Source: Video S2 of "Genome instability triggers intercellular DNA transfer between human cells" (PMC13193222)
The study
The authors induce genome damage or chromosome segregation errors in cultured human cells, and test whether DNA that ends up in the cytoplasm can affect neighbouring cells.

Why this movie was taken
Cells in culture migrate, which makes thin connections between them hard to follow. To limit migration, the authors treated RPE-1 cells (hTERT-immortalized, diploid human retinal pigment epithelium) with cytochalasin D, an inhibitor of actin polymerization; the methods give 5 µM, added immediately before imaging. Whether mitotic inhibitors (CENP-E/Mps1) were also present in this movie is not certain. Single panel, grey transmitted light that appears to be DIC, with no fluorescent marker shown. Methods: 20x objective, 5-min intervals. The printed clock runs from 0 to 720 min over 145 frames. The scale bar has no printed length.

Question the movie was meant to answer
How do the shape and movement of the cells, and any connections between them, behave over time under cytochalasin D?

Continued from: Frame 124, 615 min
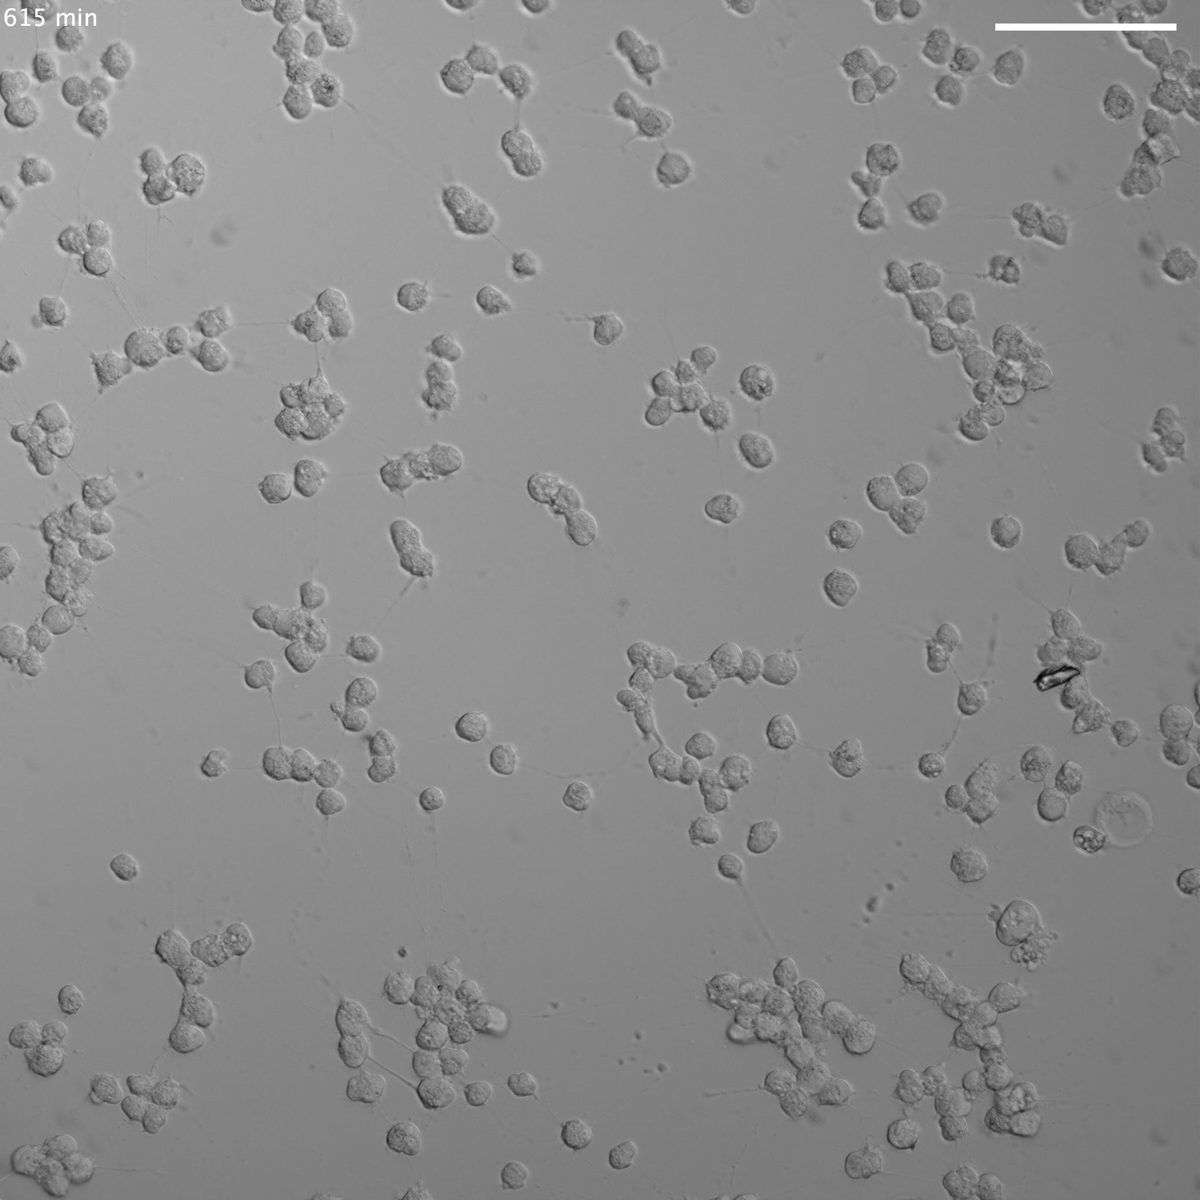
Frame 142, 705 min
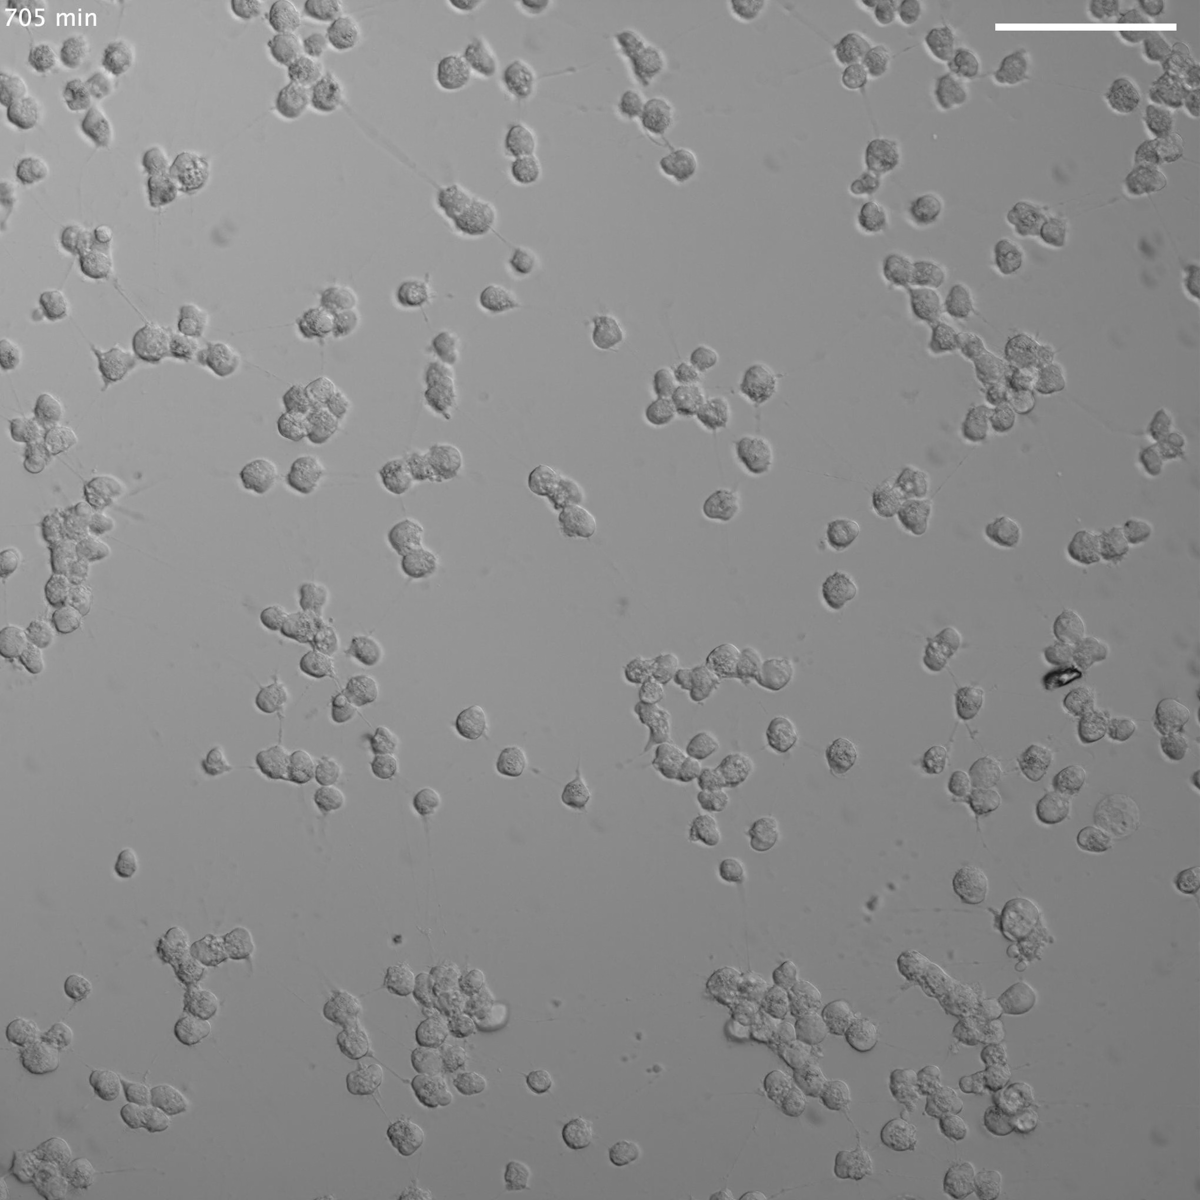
Even after eleven hours, the RPE-1 cells are not static: tethers keep failing, thinning or shortening, and rounded bodies relocate without visible lamellipodia. Both straight strands at the lower-centre cluster are still attached: the upper has thinned to a fine thread, while the lower remains distinct and has a small swelling near the cluster. Left of centre, a sphere shortens its strand toward the chain below, whereas two touching spheres above it part between about 690 and 705 min. In that same step an elongated pair nearby briefly forks, then draws into two round bodies, probably as cytoplasm recoils when basal anchors let go; its long thread to the cell below survives the change. The long thread from the upper-left cluster persists, its lower cell now drawn to a point toward it, which fits real tension.

The crumpled cell at upper right is rounder and nearer its upper neighbours, having lost its side link. Tether pulling or a transient contraction now fits better than apoptosis. The pale balloon enlarges a little more, to nearly twice its original width by about 675 min, with a round, nucleus-like body pushed against its rim. Between 690 and 695 min it loses about a fifth of its width in one step, then keeps shrinking. Sudden emptying of the giant vacuole explains this better than retraction of a bleb, since the vacuole lies inside the cell; its fate remains open.

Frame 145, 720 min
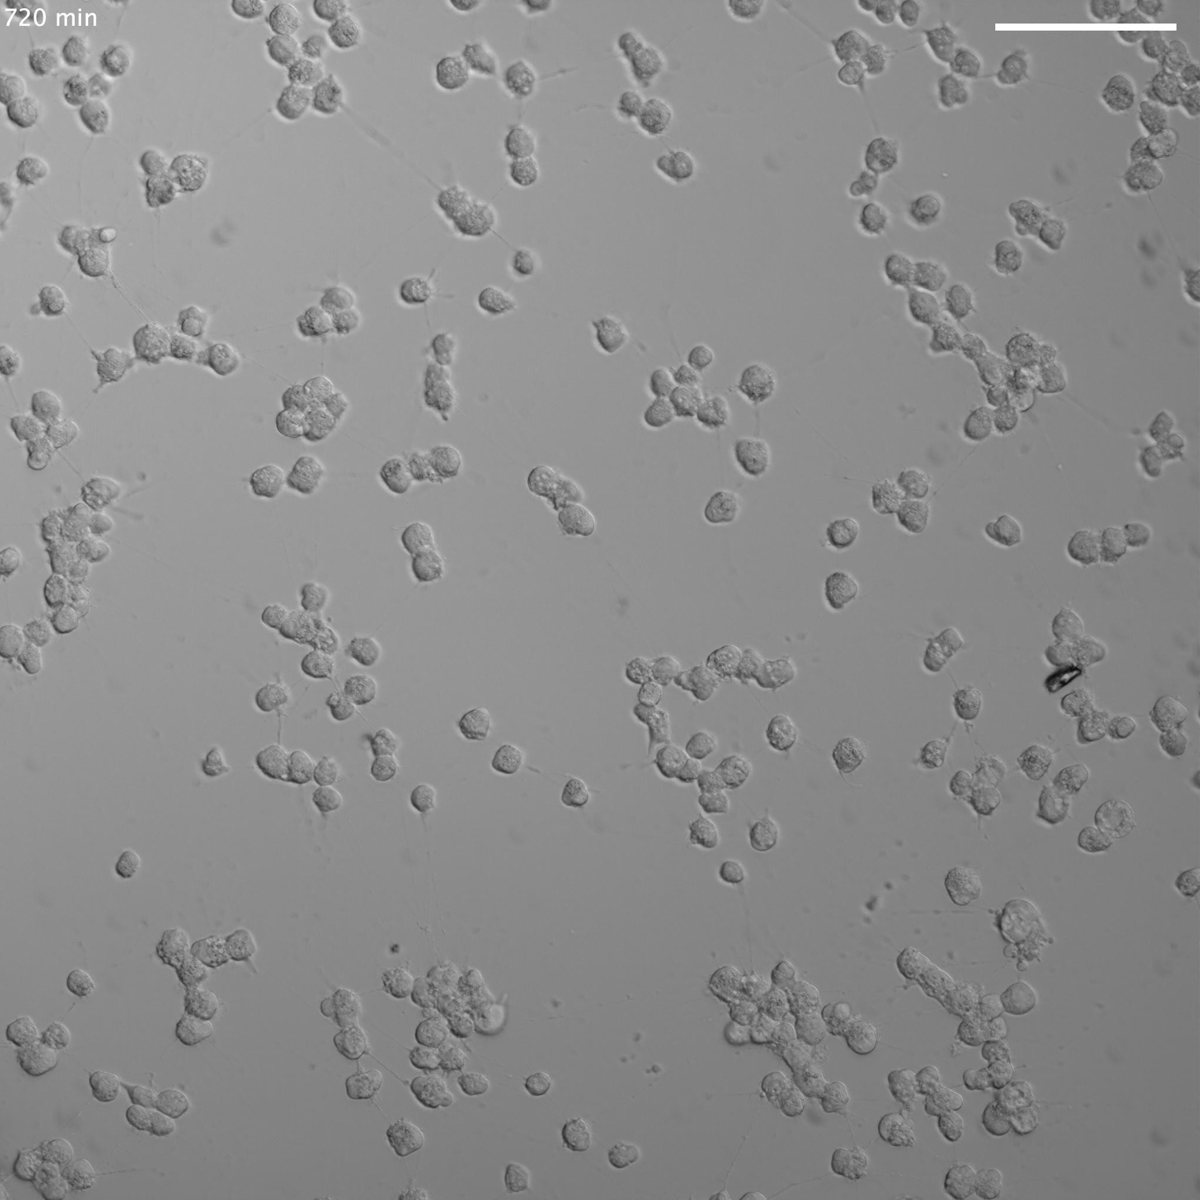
The RPE-1 cells end the movie as they have behaved for hours: rounded and linked by threads that still carry load, with single tethers failing locally. Left of centre, a two-cell body sits below a short chain. By 715 min its upper cell is drawn into a cone toward the chain, and by 720 min the thread is no longer visible, the cone has rounded off and the pair has swung sideways. A taut link that gave way explains this better than focus, because the cell changes shape too. Nearby, two separated spheres nearly close their gap without lamellipodia, probably pulled by a shortening fibre. Near the centre, a pointed cell loses its upper tail and rounds, while a thread to its neighbour is visible.

The once-ballooned cell on the right contracts further, to near its original width, and is granular again with smaller vacuoles inside a clear outline. Emptying of its giant vacuole with recovery of shape now fits better than lysis, although survival is not shown.

Over twelve hours, cytochalasin D limits crawling but not displacement. Many links persist, including both strands at the lower-centre cluster, but DIC cannot show whether they carry cytoplasm or DNA.

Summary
RPE-1 cells normally stay spread because actin stress fibres pull against focal adhesions. With cytochalasin D this balance fails. At 0 min many cells are already arborized while others are still flat. The area they cover falls by about a fifth by 70 min and a quarter by 150 min, when nearly all are spheres in islets and chains; one elongated cell holds out until about 330 min. Residual myosin tension and membrane recoil probably reel cytoplasm toward the remaining anchors, leaving thin retraction fibres and links.

From about 150 to 720 min the system is a slow tug-of-war. Bodies slide along their threads, dock, back off or recoil when a tether fails. The central strand-linked cell approaches its pair, retreats by 420 min and is docked by 600 min. Some cells briefly become pointed, then round again. Many islets hold together, presumably by cell-cell adhesion, but the largest one, at lower right, splits at about 370 to 390 min. One cell on the right fills with vacuoles from about 520 min, balloons to nearly twice its width by 675 min and collapses from 695 min. No division is recognizable.

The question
Partly answered. Cytochalasin D rounds the cells (0 versus 150 min) and suppresses visible lamellipodial crawling, so many islets remain near their places for hours (150, 420, 720 min). Displacement still occurs, often along threads. Connections are mixed: many begin as stretched processes and thin, and some fail, as at the left-of-centre pair at 720 min. Others last for hours: the lower-centre cluster and its neighbouring column stay linked from about 70 to 720 min, and a left-of-centre thread broad at 55 min can still be traced near the end. Both fade and reappear on the same path, so a newly visible thread is not evidence of a new one. Cells that round or recoil as threads vanish suggest that some links carry load. DIC cannot show cytoplasmic continuity or DNA, and this movie has no untreated control.

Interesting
1. Beads of material move along one link above the lower-right cluster, in both directions at 195 to 210 min and up toward other cells at 305 to 330 min. This could be recoil of a broken process or transfer between cells. The movement is clear; delivery is a guess. Test with a cytoplasmic dye or membrane marker in only some cells, and DNA labelling.

2. The balloon is a cell with merging vacuoles, a nucleus-like body pressed to its rim and a sudden collapse (690 to 695 min). In mammary and other secretory cells, actin loss after detachment produces one giant vacuole and favours survival, whereas non-secretory lines did not show it [PMC11542918]. A related process is plausible in this weakly attached cell; osmotic damage is not excluded. Confidence is moderate. Test with fluid-phase dextran, a macropinocytosis blocker and a death dye.

3. No division is recognizable in twelve hours, although cycling RPE-1 cells would be expected to enter mitosis. Drug-induced rounding could hide mitosis, cytokinesis could fail, or cells could arrest. This matters if chromosome errors must arise during imaging. Confidence is low, because DIC shows no chromosomes. Test with H2B and cell-cycle reporters, and count binucleate cells.

